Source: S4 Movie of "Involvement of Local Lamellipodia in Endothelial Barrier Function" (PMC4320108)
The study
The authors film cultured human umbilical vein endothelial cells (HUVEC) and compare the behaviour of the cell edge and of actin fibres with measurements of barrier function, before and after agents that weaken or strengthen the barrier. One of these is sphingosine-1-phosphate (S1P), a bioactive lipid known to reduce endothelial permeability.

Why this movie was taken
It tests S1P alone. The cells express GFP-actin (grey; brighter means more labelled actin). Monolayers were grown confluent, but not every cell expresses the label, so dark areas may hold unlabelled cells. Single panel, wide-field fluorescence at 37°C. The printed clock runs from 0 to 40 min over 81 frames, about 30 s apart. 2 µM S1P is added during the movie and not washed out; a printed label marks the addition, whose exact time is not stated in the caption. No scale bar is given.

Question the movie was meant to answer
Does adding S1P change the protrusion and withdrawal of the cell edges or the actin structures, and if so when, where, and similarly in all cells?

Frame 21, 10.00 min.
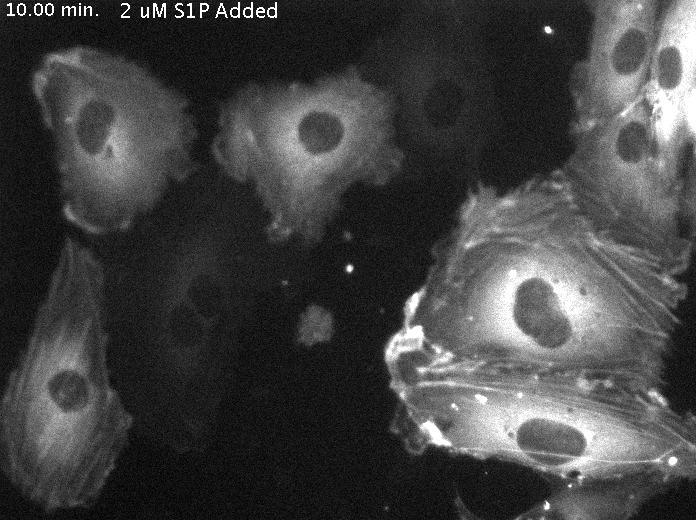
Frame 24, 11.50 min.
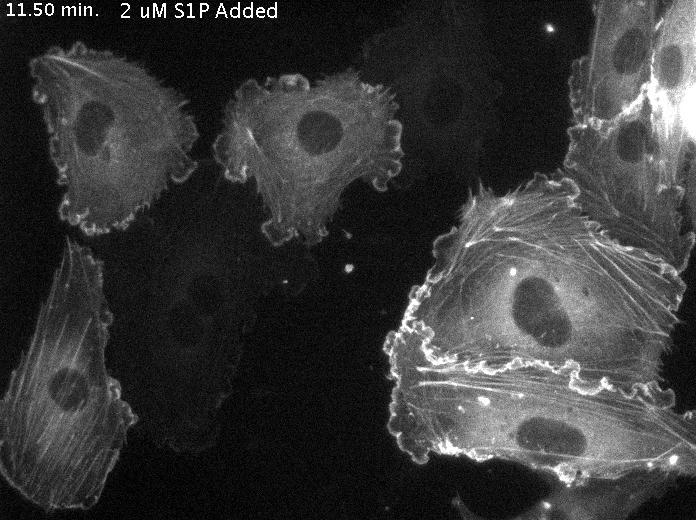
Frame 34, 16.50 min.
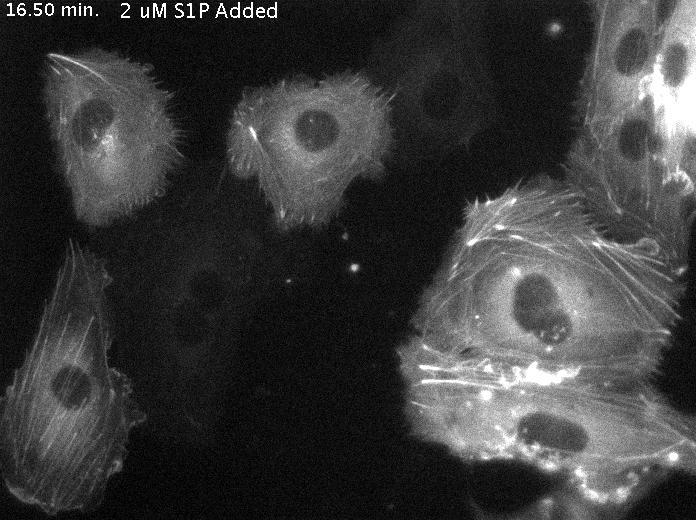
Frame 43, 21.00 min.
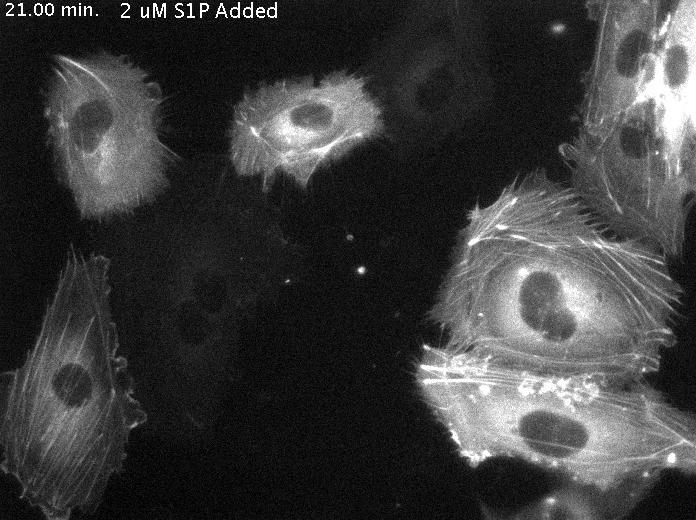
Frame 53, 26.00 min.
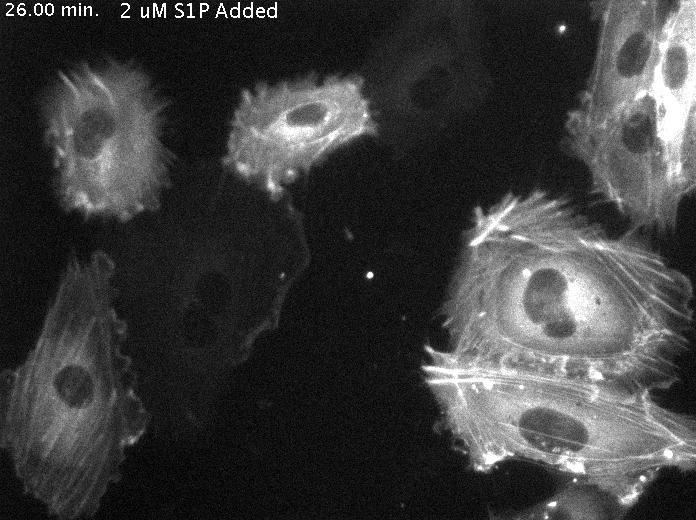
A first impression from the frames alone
The diffuse actin halo around the nucleus dims when the edges burst into protrusion, then returns over the next 10-30 min. Seen: the halo is bright in sharp baseline frames (0-3 min) and in blurred ones (4.5-10 min). It is clearly dimmer at 11-19 min, while edge ruffles and fibre bundles are bright, and it is bright again from about 24 min to the end. Similar basal focus at 0-3 and 11.5-12.5 min makes focus alone a weak explanation, and the recovery argues against bleaching. Established: the diffuse signal includes unpolymerised actin and scales with cell thickness. Inference: the cell may move a visible share of its monomer pool into filaments during the S1P burst and recover it later. Thinning during spreading followed by thickening during contraction is the main alternative.

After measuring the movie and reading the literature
Central actin glow dips when cells spread
Within about a minute of adding the lipid S1P, the actin glow around the nucleus fell by about a quarter to a third in all five vessel-lining cells measured while the cell rims brightened, then mostly came back within 5-8 minutes; whether the cells briefly flattened or used up free actin cannot be told from this movie.

When S1P reaches these endothelial cells they throw out lamellipodia, and the actin glow around the nucleus drops at the same moment. I measured five cells and all five drop, by 22-34%, starting at frame 23 (11.0 min) with a minimum at 11.5-12.5 min. By 18-19.5 min two of five are back to 95-96% of baseline; three are only at 82-85%, and one of those slips again. Later overshoot goes with contraction and is a second phase.

Obvious artefacts do not explain it. The bright particle matches its sharp-baseline flux, accidental baseline focus loss changes the ring by 4% or less in all five cells, and added blur leaves TM at 0.72-0.79. A focus shift does coincide with onset. In S5, with nearly steady sharpness, five of six cells dip 17-35% at S1P and recover in 6-8 min; the sixth does not, and one cell dips again later with nothing added. After NSC23766 or blebbistatin, 12 of 12 cells stay within about 7% at first.

Total signal is roughly but not perfectly conserved: 3-7% lower in three masks, depending on baseline. In the two isolated cells about 10% of the signal leaves the centre and 53-66% of that reappears in the outer 20 pixels; in the touching pair only 25% does.

The cause is untested. A volume marker or F/G-actin assay is needed and absent, and nuclear area, the one shape proxy available, did not support flattening. If free monomer were drained, diffuse signal should fall everywhere (established: monomer diffuses fast), yet the intermediate cytoplasm holds or rises. That leans toward transient flattening. Against it, footprint rises only 2-4%, and fine bright structures gain 10-35% of the central loss against sharp baseline and 31-57% against blurred baseline, so filament incorporation could be a large part. A possible dip near thrombin addition, when protrusion is suppressed, suggests a burst may not be required, but focus and total signal also changed then.

The paper quantifies the protrusion burst; its Figure 2A prints these frames and shows the dimmer centre unremarked. Supplementary Figures S6 and S7 were judged from captions only. The same group later described the response as rapid spreading then contraction, so the dip may be its optical consequence. CaAR is a related shift in the opposite direction. I found no report of the dip in a limited search. The result is a real, modest, reversible redistribution with an undecided cause.

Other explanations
1. Monomer incorporation into edge filaments as main cause (about 37%). For: timing, rim gain, large sharp-structure gain in the pair, recovery as lamellipodia withdraw. Against: intermediate zone rises; small sharp gain in isolated cells against sharp baseline. The filter can miss lamellar meshwork, so the budget does not decide. Some incorporation is nearly certain.
2. Change in a perinuclear F-actin or organelle-associated pool, e.g. calcium-driven (about 8%). Published CaAR runs the opposite way. In S5 some cells dip near thrombin addition (R1 about 113->91 and back, a check plot) when protrusion is suppressed, and C dips later with nothing added, so a dip may not need a protrusion burst; the thrombin stretch has a 3-4% total fall and focus changes.
3. Focus, lamp, bleaching, display or medium addition as main cause (about 5%). Against: blur tests, bead, S5 with near-steady sharpness (lap 21->24), little change in S9/S10. For: focus shift at frame 23.
4. GFP quenching or pH (about 2%): total fell only 3-7%.

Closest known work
Nearest opened: PMC4871357 (same group, passages): 2 uM S1P causes initial rapid spreading and then contraction. Same drug, cells and sequence; what is left as new is only the measured, reversible central GFP-actin dip and its approximate budget. PMC4320108 (source, opened): same cells and burst, no central dimming reported. PMC4650616 (passages): AFM, S1P re-spreads pulmonary endothelial cells with a cortical ring, but after thrombin and at 18-60 min resolution. PMC5140269 (passages): CaAR, fast reversible actin shift and competition for monomer, opposite direction. Not opened (search abstracts only): PMC2855347 (fast G-actin transport to leading edge), PMC5658337 (S1P, cytoskeletal proteins to periphery).

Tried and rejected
Threshold nuclear segmentation leaked into gaps, replaced by radial-gradient ring. Nuclear area as flattening gauge: inconsistent. S8 as independent marker: wrong crop and label. Thrombin movie folder (other2, S2) was readable and measured in a check but clipped to zero background and not formally opened; no weight placed on it. Blur simulation returned NaN for several entries, including all TL S1P values. Distance bins for the touching pair mix the junction between the cells with their interior, so its budget is weaker than TM and TL.

